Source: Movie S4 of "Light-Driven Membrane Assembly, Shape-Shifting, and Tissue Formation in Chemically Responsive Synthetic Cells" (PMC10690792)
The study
The authors make cell-sized giant vesicles from artificial lipids whose tails contain azobenzene, a group that 365 nm light switches from its trans to its cis form, and test how light and added chemicals affect them. There are no living cells.

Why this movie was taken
It belongs to tests combining light with a multivalent polymer. Vesicles of lipid 2 (AB-C10, formed in situ from an azobenzene aldehyde and decylamine) were treated with 5 mol % Dex-RhoB, dextran carrying several rhodamine B dye molecules. The view is a single greyscale fluorescence panel; the signal is taken to come from the rhodamine B on the polymer, so bright areas show where the polymer is. The vesicles are exposed to 365 nm LED light; the closing label reads "after 365 nm (3 min)", and the white arrows were added by the authors. Scale bar 10 µm. The frame interval and the exact moment the light starts are not stated.

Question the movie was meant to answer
What, if anything, happens to polymer-treated vesicles, individually and in relation to each other, during 365 nm illumination?

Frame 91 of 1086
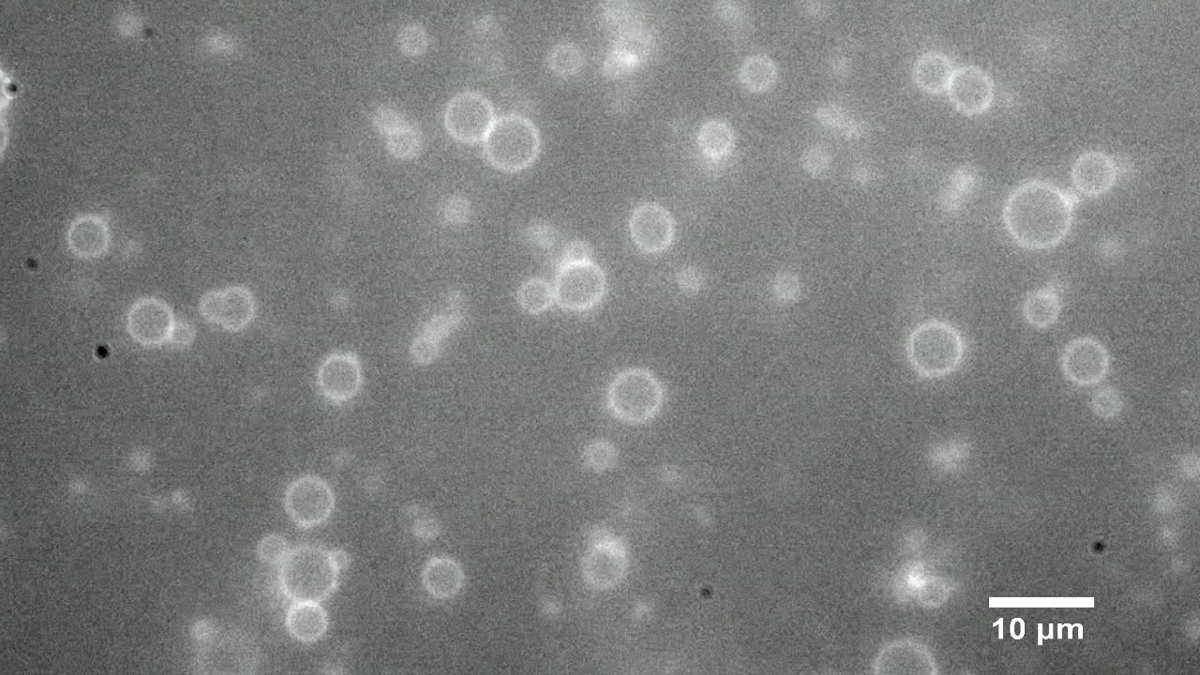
These synthetic cells are giant vesicles bounded by membranes of an azobenzene lipid, assembled in situ from the aldehyde and decylamine. In the trans form the tails are straight and should pack closely; 365 nm light bends them to cis, which in azobenzene-phosphatidylcholine membranes raises membrane area by up to about 25% and softens the bilayer (PMC10625111). Dex-RhoB adds a second input: each dextran carries several rhodamines, which probably anchor in or on the membrane, so one chain could grip several sites on one vesicle or bridge two. The experiment asks whether photoswitching makes polymer-coated membranes bend, rupture, adhere or fuse.

At this point the polymer already decorates the membranes, since rhodamine outlines most in-focus vesicles as closed rings. Their interiors are brighter than the surrounding medium, by a little under half as much as the rims are; blurred membrane above and below the focal plane would do this, so it does not show that polymer has got inside. The vesicles, mostly about 3–6 µm across, are round and intact, with no obvious budding or collapse. Many stand alone, but others touch in pairs or small clusters, keeping separate outlines; polymer bridging could hold them, as could ordinary adhesion or chance contact. A few intense patches are probably polymer-rich lipid aggregates or crowded small vesicles. The light's start is unstated, so this is a reference state, not a proven dark control.

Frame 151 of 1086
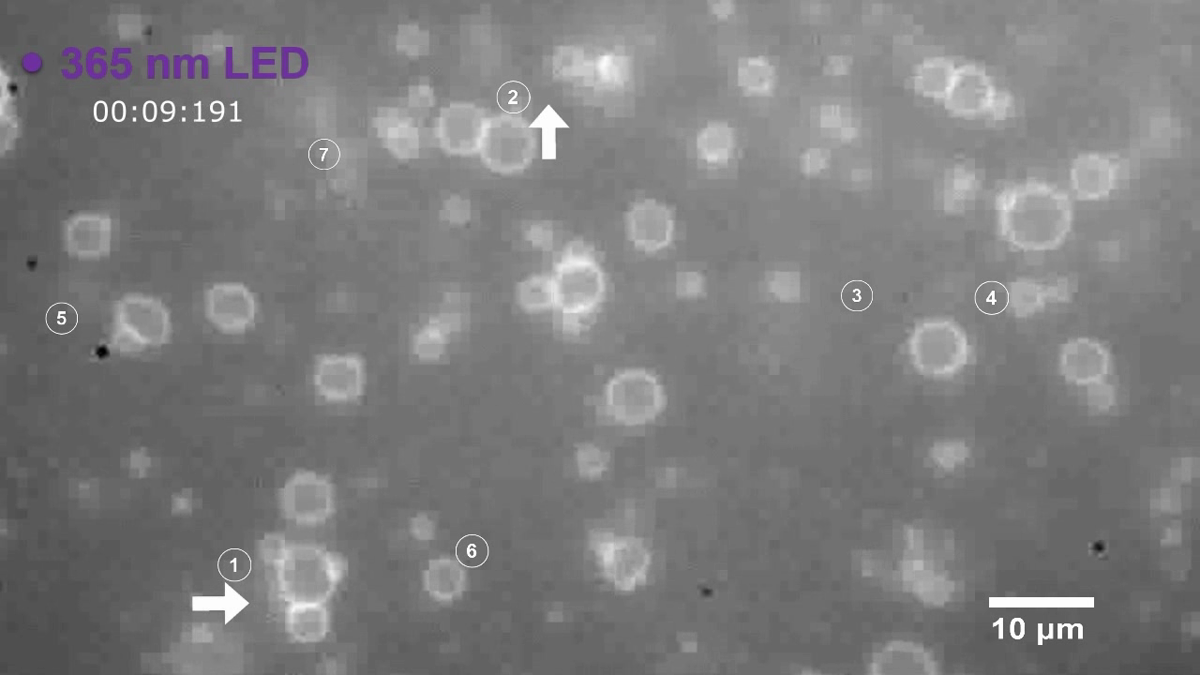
These synthetic cells are already held loosely enough to move against one another before the light label appears: during a few seconds of unlabelled footage, the small partner beside 5 shifts from the right of its larger neighbour towards its underside. The 365 nm clock then starts, and now reads 9.2 s. The partner carries on round to the lower left, its bright boundary intact, so this rolling or sliding is not evidence of a light response. Likewise a bright bead creeps along the rim of the large upper-right vesicle, over its top to the upper left.

The two-lobed vesicle right of 5 turns its small lobe upwards and loses it from view by about 3 s. Fusion could do this, but the remaining ring stays about 3.6 µm across, so the lobe more probably rotated behind or out of focus.

The new arrow at 2 points to a faint vesicle and a bright cluster above the nearby pair, and the gap between them fills by 9 s, a possible capture. The arrow at 1 marks only haze so far. Isolated vesicles remain closed and similar in size; their jagged outlines are compression, not membrane roughening.

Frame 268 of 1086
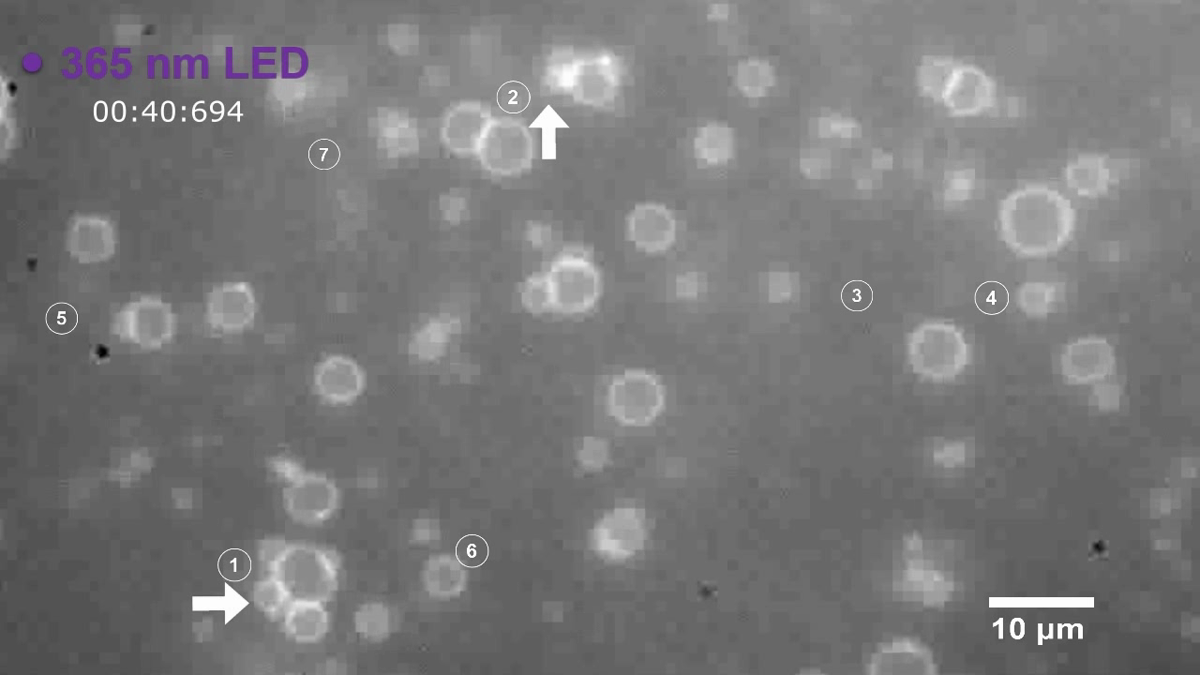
The first clear gain of a partner under the light happens at 1: between about 20 and 33 s, haze on the left of the arrowed group sharpens into a small closed vesicle wedged against the large one and its lower neighbour. It either docked from out of focus or moved up into view while already attached. At the arrow by 2, a small vesicle and a bright cluster also join into one touching group, probably two vesicles with dense labelled material between.

Existing contacts tighten as well. In the pair below arrow 2, centres that began about 4.7 µm apart are about 4.0 µm apart by 33–41 s, while each vesicle keeps its diameter and a bright membrane divides them. A widening adhesion patch would do this, though tilting of the pair could shorten the projected distance.

Mobility persists without merger. The bead on the large upper-right vesicle goes back over the top and reaches the contact with its neighbour by about 33 s, so it is crawling or being carried, not absorbed. The small partner beside 5 keeps its boundary as it moves round to its host's left side. A faint bump below the central cluster disappears by about 14 s, more probably leaving than fusing.

Another small vesicle beside an isolated one at 35 s is gone by 41 s, so contact alone does not ensure lasting adhesion. Most vesicles stay intact and near their original size.

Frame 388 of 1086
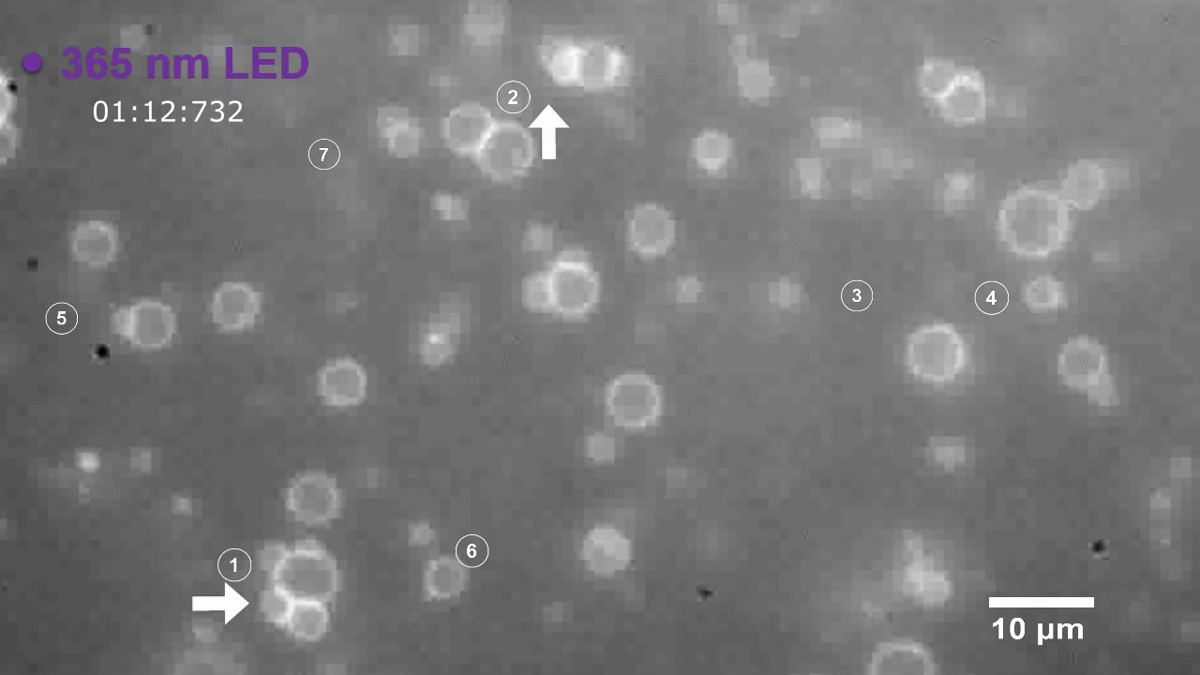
Between about 41 and 73 s, these synthetic cells mainly hold and rearrange their contacts; no merger is clear, and isolated vesicles keep their size and closed membranes. At 1 the newly arrived small vesicle becomes plainer against both neighbours, and bright membranes separate all three. The pair below arrow 2 neither closes further nor opens, its centres staying about 4 µm apart. The arrowed cluster above it resolves into side-by-side lobes.

The bead on the large upper-right vesicle has moved from the contact with its neighbour to the lower-right rim, where it sits from about 44 to 66 s before blurring out. It has now travelled round much of the rim, so it was never absorbed; it is a small attached body moving over a fluid membrane, or marking the vesicle's own rotation. The small attachment on the vesicle above cluster 1 disappears by about 51 s without visible host growth.

Polymer bridging probably lets membranes slide while adhering, although ordinary adhesion would look similar. If photoswitching loosens these bilayers, that alone is not quickly driving attached vesicles to fuse.

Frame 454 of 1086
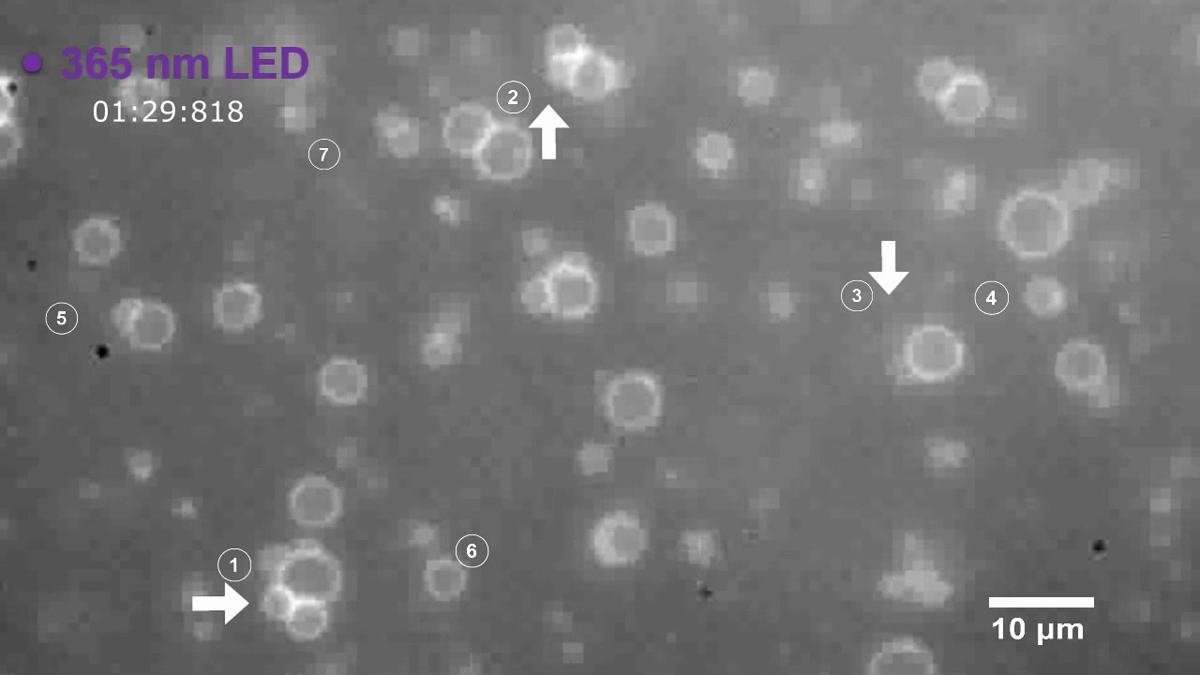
Ninety seconds into illumination, these synthetic cells are still reorganising their contacts rather than clearly merging. The arrowed cluster above 2 turns: its side-by-side lobes become a small vesicle diagonally above a larger ring, with a bright boundary still between them. Beside label 5, the small partner sharpens into its own ring overlapping its larger neighbour's upper left, strengthening the case for rolling or sliding over fusion. The trio at 1 and the pair beside 2 keep their dividing membranes.

A new arrow at 3 appears as a faint, rhodamine-labelled lump emerges on the lower left of a previously isolated vesicle, visible only in the last few seconds. The host neither shrinks nor loses its closed rim. A small vesicle may be docking from out of focus, perhaps captured by polymer; alternatively, extra membrane area from cis lipids could be pushing out a bud. One faint appearance cannot separate these, so whether the lump persists, detaches or is absorbed will matter.

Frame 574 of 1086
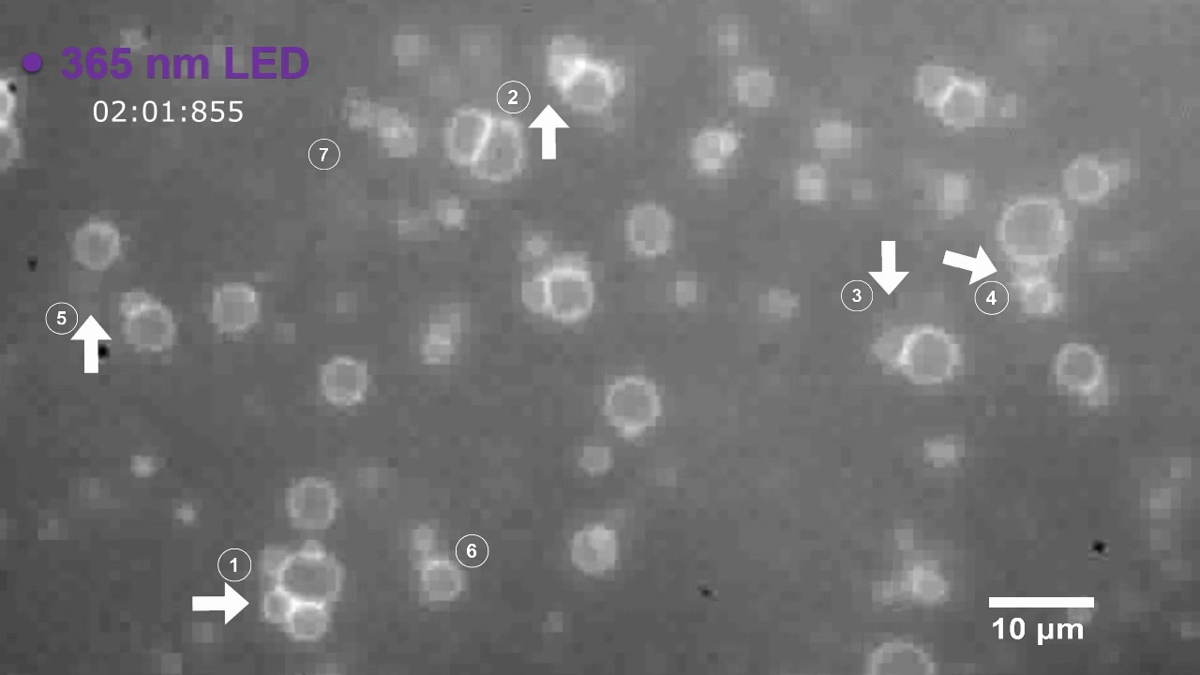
Adhesion now spreads fastest in the pair below arrow 2. Its centres, about 3.8 µm apart at 90 s, close to about 3.1 µm by 110 s and 2.0 µm by 122 s, while the dividing membrane lengthens to about 4.5 µm and becomes a bright, nearly straight wall. The two vesicles are zipping together over some 20–30 s. Their free caps become slightly larger in radius, as expected when fixed volumes are pressed flat by a membrane with area to spare. The persistent wall argues against completed fusion, though hemifusion cannot be excluded.

At 3, the lump becomes a rounded lobe on the left rim by about 106 s, fades, then returns at 122 s, with the host's closed membrane still between them. That persistence favours a small vesicle held at the surface and rocking through focus, although a tethered bud is not excluded.

At 4, the free vesicle hardly moves; instead faint labelled material comes into the gap below the large vesicle by about 117 s and touches both, probably another vesicle arriving from out of focus. The small neighbour at 6 also moves closer to its ring. The trio at 1 stays divided, and the new arrow at 5 marks no clear event yet.

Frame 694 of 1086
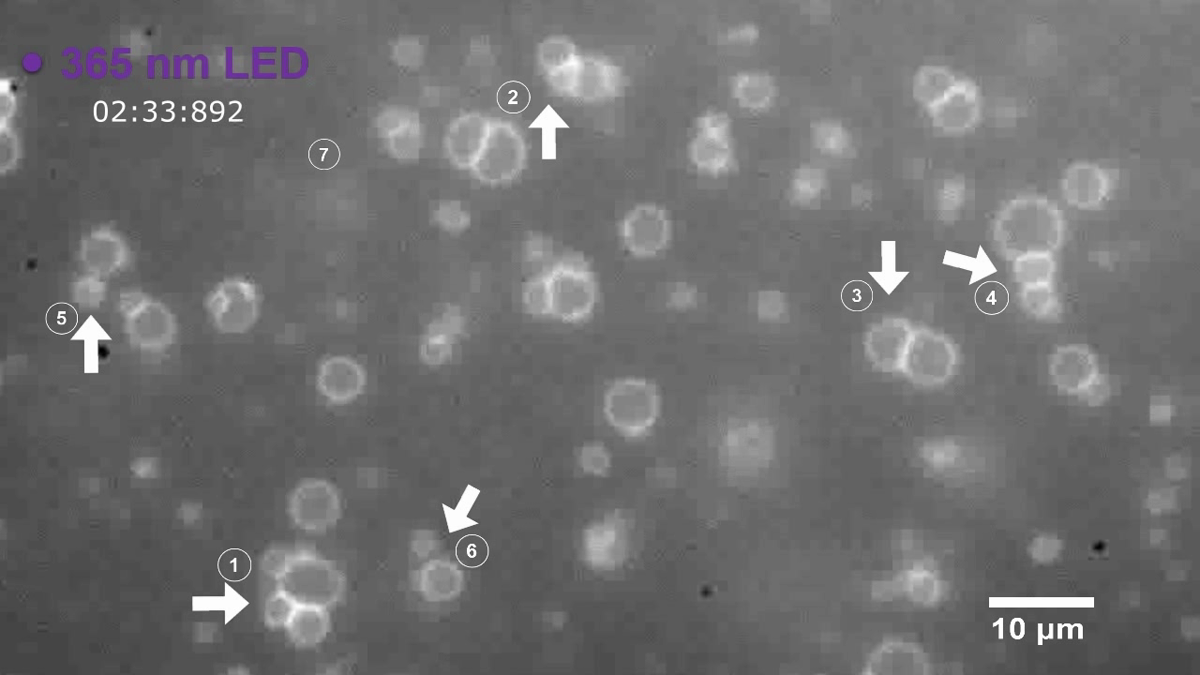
These synthetic cells are now assembling into adhering pairs and chains rather than fusing. At 3, the lobe comes into focus as a complete ring almost as large as its host, swinging level with it across a bright shared wall. Since the host has not shrunk, this is a docked vesicle, and budding now looks unlikely. At 4, the material in the gap resolves into a vesicle pressed flat between the large one and the lower one, making a chain of three.

At 5, a small vesicle appears under a previously single one after about 127 s and stays for the rest of the interval. The neighbours at 6 remain touching but separate.

Right of 5, the small lobe lost from view in the first seconds of light, or another vesicle like it, reappears on the host's left by about 128–134 s. It then moves over the host, where it makes a bright inner arc. That favours a vesicle rolling over its partner, rather than early fusion or an inward fold. The host's outline is now about 4.2 µm across instead of 3.6–3.8 µm; this could be focus or the partner bulging it.

The pair below arrow 2 stops closing, its centres about 2.0–2.2 µm apart. Its wall bends slightly but persists, as if attraction now balances membrane tension.

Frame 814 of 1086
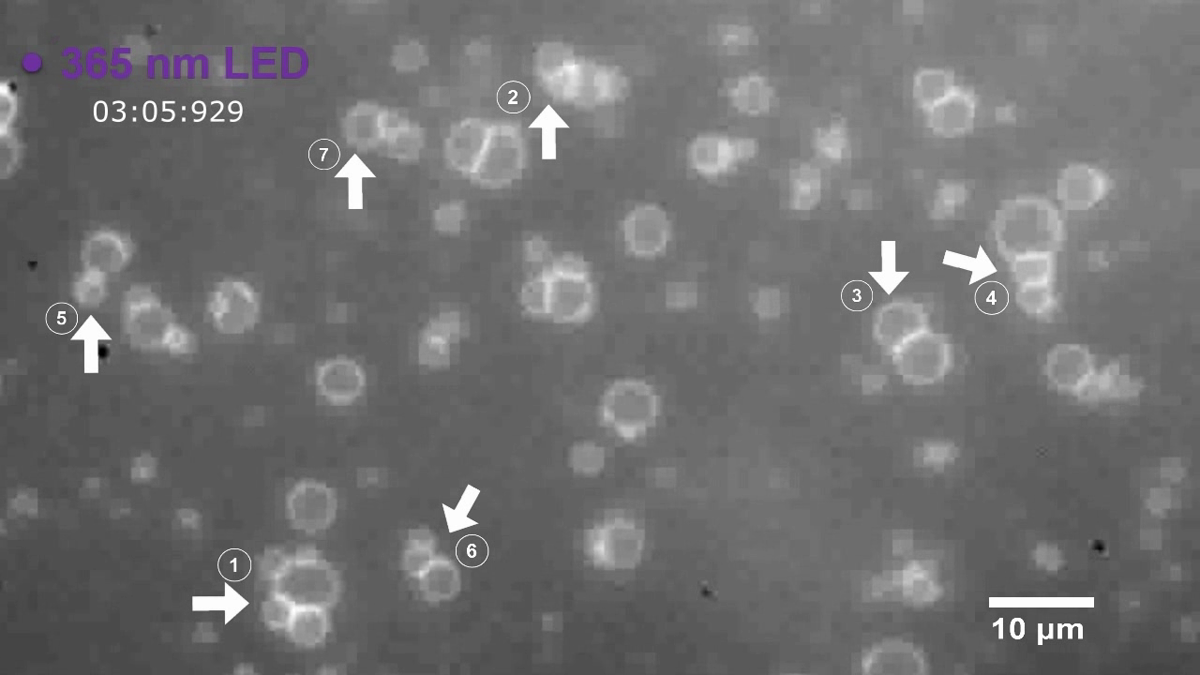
These synthetic cells keep recruiting neighbours past three minutes of light, and contacts, once made, mostly hold without merging. At 7, a vesicle comes into focus by about 165 s against the left of an existing cluster and stays, probably drifting up from the haze seen there before. The vesicle right of 5 gains a small lower-right attachment by about 159 s that persists, and the one below 4 ends with a short train of small labelled bodies. At 6, the neighbour sharpens into a ring touching its partner.

At 3, the attached vesicle swings from beside its host to the upper left, yet the bright shared wall survives. Such turning without separation fits polymer bridges, or ordinary adhesion, holding fluid membranes together. Capture is not universal: a small body touches the host's lower right near 165 s and is gone by 170 s.

The wall beside 2 straightens again after curving, and the trio at 1 and chain at 4 stay divided, so contacts deform but do not progress to clear fusion.

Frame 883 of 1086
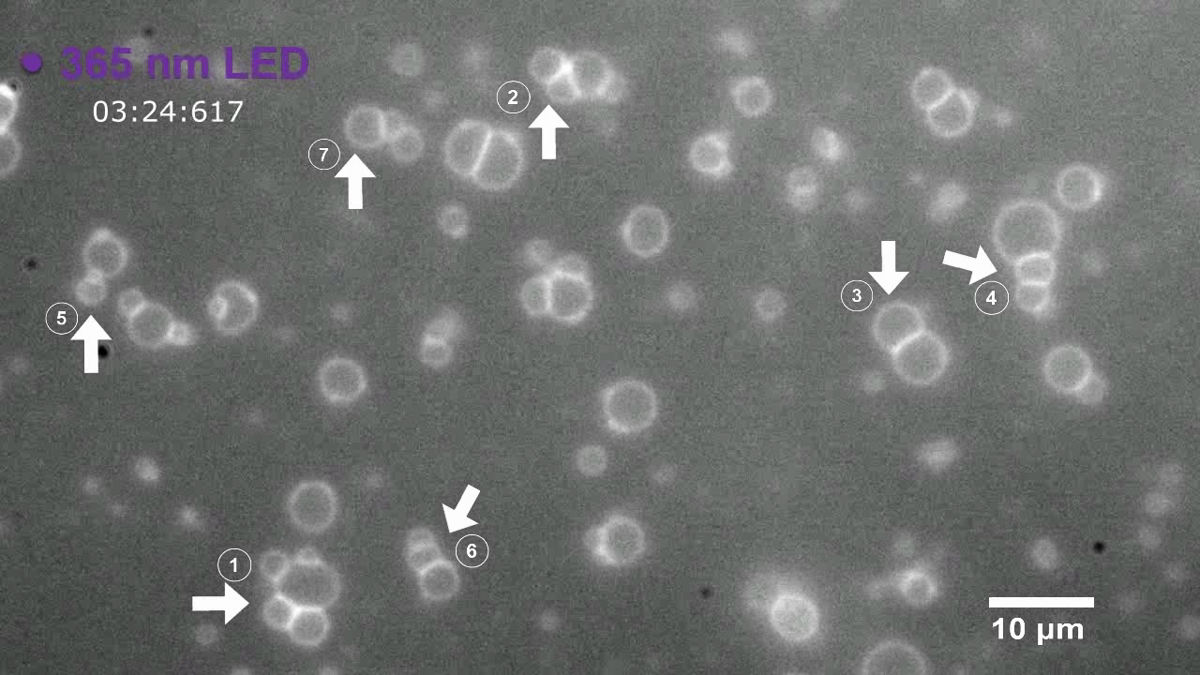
Past three minutes of light, these synthetic cells remain adhering assemblies of closed vesicles, and no contact clearly completes fusion. Crisp, round outlines in the latest view show that the contact walls are real: 1, 3, 4 and the pair below arrow 2 all keep bright membranes between partners. Those walls probably look brighter than free rims because two labelled membranes, perhaps with polymer between them, lie together.

The arrowed cluster at 2 resolves into at least three touching vesicles, and 6, so far described as two neighbours, proves to be a chain of three, its two upper members stacked on the original ring. At 1, two further small members sit on the upper side of the large vesicle, which is itself now oval. Right of 5, the inner arc becomes a small round vesicle, supporting overlap or enclosure over a fold.

Below 4, the train thins to one attached vesicle by about 204 s without host growth, suggesting loosely held bodies drifted away. Meanwhile, a diffuse patch left of the scale bar sharpens into a bright vesicle; its apparent filling could be trapped polymer or out-of-focus membrane.

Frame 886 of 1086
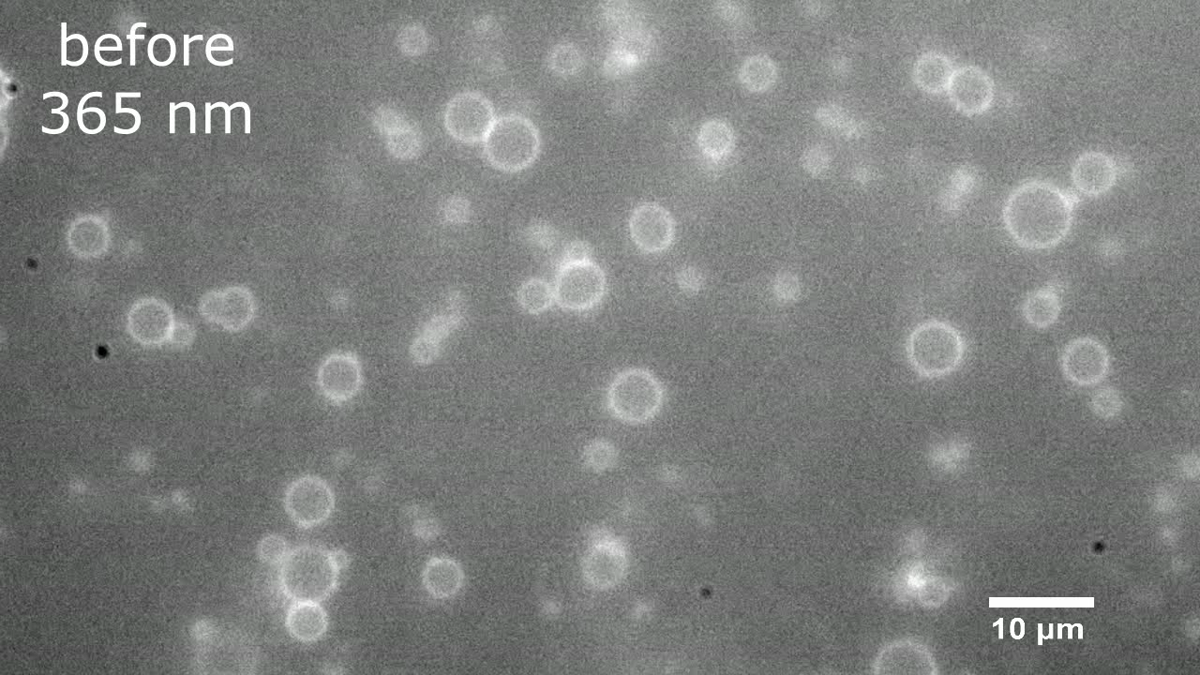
The movie has cut back to the "before 365 nm" state, repeating its opening view, so the synthetic cells have not separated again or switched back to trans. Set beside the view at about 204 s, this baseline shows what illumination accompanied: adhesion spread. The pair below arrow 2 starts as two round vesicles touching at nearly a point, their centres 4.7 µm apart, and ends pressed along a straight wall about 4.5 µm long, centres 2.1 µm apart. The upper-right pair, the lower partner at 1 and the left partner in the central cluster change likewise. The vesicles at 3, 5 and 6 begin as single in-focus rings and gain partners.

Cis tails probably add membrane area and lower tension, letting taut spheres flatten so that polymer or ordinary attraction can zip contacts wider. The pair itself fits this: treated as spherical caps, the two vesicles together keep nearly the same volume, about 98 then 107 µm³, while their membrane area rises by roughly 10–15%. Without an equal dark period, however, time alone could explain some new encounters.

